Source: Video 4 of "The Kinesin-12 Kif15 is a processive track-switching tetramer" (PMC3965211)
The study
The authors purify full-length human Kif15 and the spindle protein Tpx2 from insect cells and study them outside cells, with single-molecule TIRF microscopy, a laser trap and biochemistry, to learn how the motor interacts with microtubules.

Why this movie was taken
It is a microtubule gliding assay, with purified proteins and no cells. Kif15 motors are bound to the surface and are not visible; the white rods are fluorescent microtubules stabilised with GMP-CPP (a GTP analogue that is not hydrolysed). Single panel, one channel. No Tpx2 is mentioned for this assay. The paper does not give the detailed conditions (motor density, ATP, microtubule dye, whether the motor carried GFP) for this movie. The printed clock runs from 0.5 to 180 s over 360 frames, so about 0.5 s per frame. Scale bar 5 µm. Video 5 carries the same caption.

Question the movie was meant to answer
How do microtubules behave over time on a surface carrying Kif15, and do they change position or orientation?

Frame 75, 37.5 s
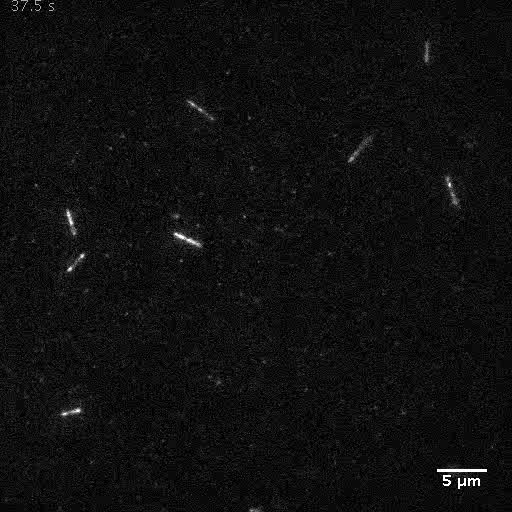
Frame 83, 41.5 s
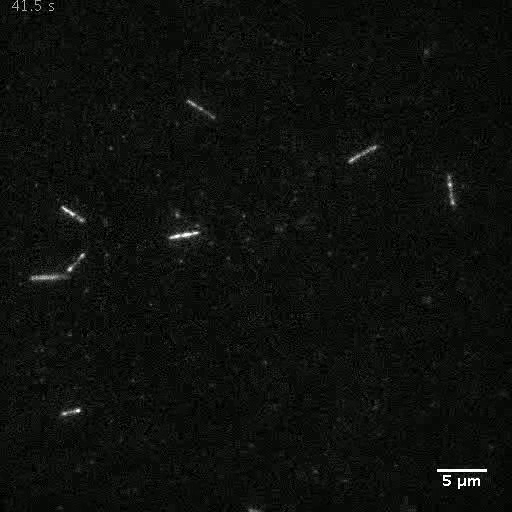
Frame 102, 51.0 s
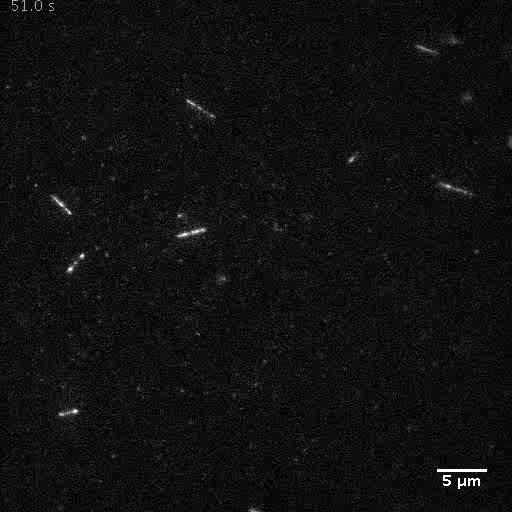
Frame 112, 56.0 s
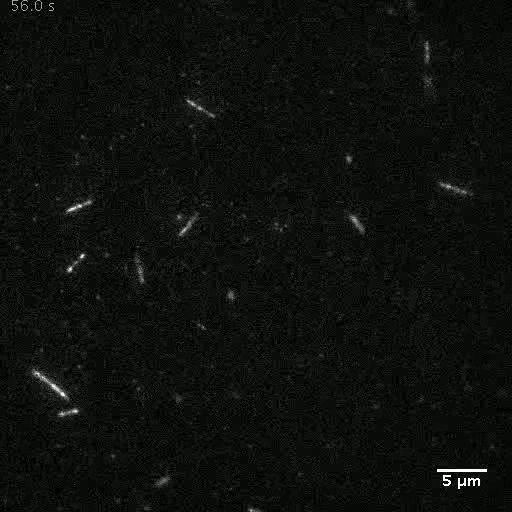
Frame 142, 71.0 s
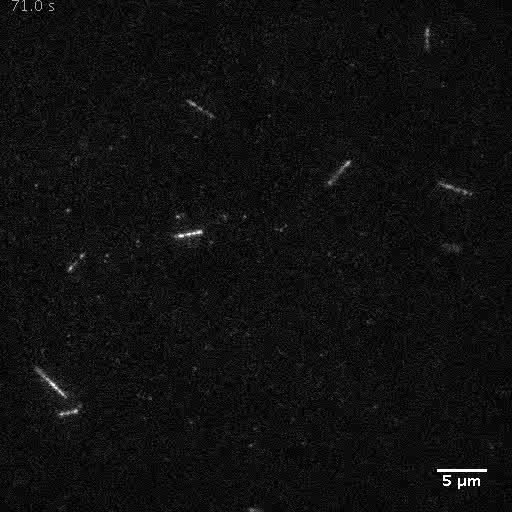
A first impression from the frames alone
The contact reaches a microtubule end repeatedly without losing it, and at both ends. Seen: the upper left-hand filament slides until a tip sits on its anchor (for example 37.5, 48 and 169.5 s), hinges there or turns back, and stays bound. Between 48 and 51 s, and between 165 and 169.5 s, the contact passes from near one tip to near the other in view, so both ends retain it. The uppermost filament also hinges at an end and later slides back. A contact wandering at random should eventually run off an end. Inference: microtubule ends act as reflecting barriers, or a second microtubule-binding element keeps hold while the heads slide. Retention at both ends argues against a purely plus-end-specific dwell.

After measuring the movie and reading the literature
Tethered microtubules slide to either end without escaping
In one movie of a Kif15-coated surface, three microtubules stayed held at one fixed point for three minutes while that point wandered along them and reached both ends without letting go, although two other microtubules held at or near an end did come off.

The tests that would settle this - a motor-free surface, polarity marks, known motor density - do not exist in these movies, and two filaments in the same movie came off at or near an end. What survives is narrower than the first reader's inference but real.

A microtubule held by one sliding contact should be lost when the contact runs off its tip. In three filaments it was not. Rods fitted in each frame all pass through one fixed point, within 12-18 nm, during three minutes of swivelling. The contact wanders along the filament without significant drift, D about 0.05-0.07 µm²/s, independently in each filament, which argues against flow or stage drift.

All three go from one end region to the other. A strict rerun leaves two passages with no missing frame, both in the uppermost filament; the other two filaments each qualify with one missing frame. Only the upper-left filament has a pattern that labels its ends: its contact lies 0.1 µm from one tip at 37.5 and 48 s and 0.44 µm from the other at 51 s. Two quoted events thus stop about 0.4 µm short, and 29 of 242 fits of the uppermost filament put the pivot beyond its tip.

At a tip the filament often swings out of view, leaving a spot. Including these, there are 39 end episodes in 307 s, none ending in loss. That allows up to 7.4% loss per episode, in filaments chosen because they lasted. Perfectly absorbing ends would lose them with medians of 6.5-18.5 s. Plain reflection fits poorly too: visits are fewer and longer than simulated. The two losses, after about 36 s and within about 10 s, show that ends leak.

Video 5 shows tip arrival and holding in two filaments, but not securely at both ends.

The source paper already states that filaments pivot around their ends here, and that over 90% of single Kif15 motors stay on at an end, dwell for a median 18.8 s and may resume diffusing (figures). It does not, in passages read, follow the contact or show both ends. Elsewhere, surface-bound Ndc80 and EB1 let microtubules diffuse yet hold their ends with no end-specific binding.

I read this as a new case of a known kind: a multivalent diffusive attachment with retaining, leaky ends. A plus-end-only dwell is unlikely for the labelled filament. Whether one tetramer, a cluster, a second binding element or the tilt freedom of an end-held filament is responsible is untested.

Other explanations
1. Several motors in one sub-resolution cluster: about 45%, a sub-case of the best explanation. For: 0 losses in 307 s of end time against an 18.8 s median end dwell and a 32.5 s median residency of diffusing single motors (Figure 2B); selection weakens this. Against: tight pivot and large rotations exclude two simultaneous contacts more than a few tens of nm apart; a second anchor visibly locks rotation (right-hand filament after 47 s).
2. Plus-end-only dwell: under 10% for UL (both fingerprinted ends keep the contact); weaker for TOP and RC, whose ends have no independent label.
3. End affinity versus tilt freedom of an end-held filament (entropy): undecided, not tested.
4. Contact stops short of the true tip: cannot be excluded for the last tens of nm; fits reach within 0.1 µm in all three, though two quoted events stop at 0.4 µm.
5. Non-specific surface anchor: about 10-15%; needs the missing motor-free control.
6. Flow, drift, or exchange of filaments in dim gaps: under 5%.

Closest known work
Nearest opened: PMC3965211 (source): same movie, pivoting around ends; single-motor end retention and return to diffusion. Left as new: following the contact along surface-held filaments, and retention at both ends (identity verified in 1, passages in 3).
PMC6459870 (Chakraborty 2019, opened in passages): microtubules diffuse on bead-bound Ndc80 or EB1; many diffusing molecules keep an end held without end-specific binding; EB1 gives reversible end-to-wall transitions. Differs: non-motor proteins, about 11-13 Ndc80 engaged, mostly paired with CENP-E; not Kif15.
PMC5992172 (kinesin-14 Ncd diffusive tail; abstract only, not opened): diffusive second binding element, between crosslinked microtubules.
PMC5216134 (KlpA; abstract only, not opened): non-motor tail alters behaviour when surface-anchored.

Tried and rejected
Smallest-rotation end tracking alone: wrong once for UL across the 63-75 s gap; replaced by fingerprint. Fingerprinting TOP and RC: failed (consecutive-frame agreement 0.66, 0.87). My first passage criterion scaled the rotation limit with gap length and was too loose; rerun strictly, all five passages survive with a fixed 0.8 rad limit but only two are free of missing frames. Lower-left pivot fit failed (angle barely changes); tip positions used. Flow/drift and exchange during gaps rejected. Purely reflecting ends: poor quantitative fit. Eight literature searches found no open paper with surface-bound Kif15 holding both ends; paywalled classics not reachable.

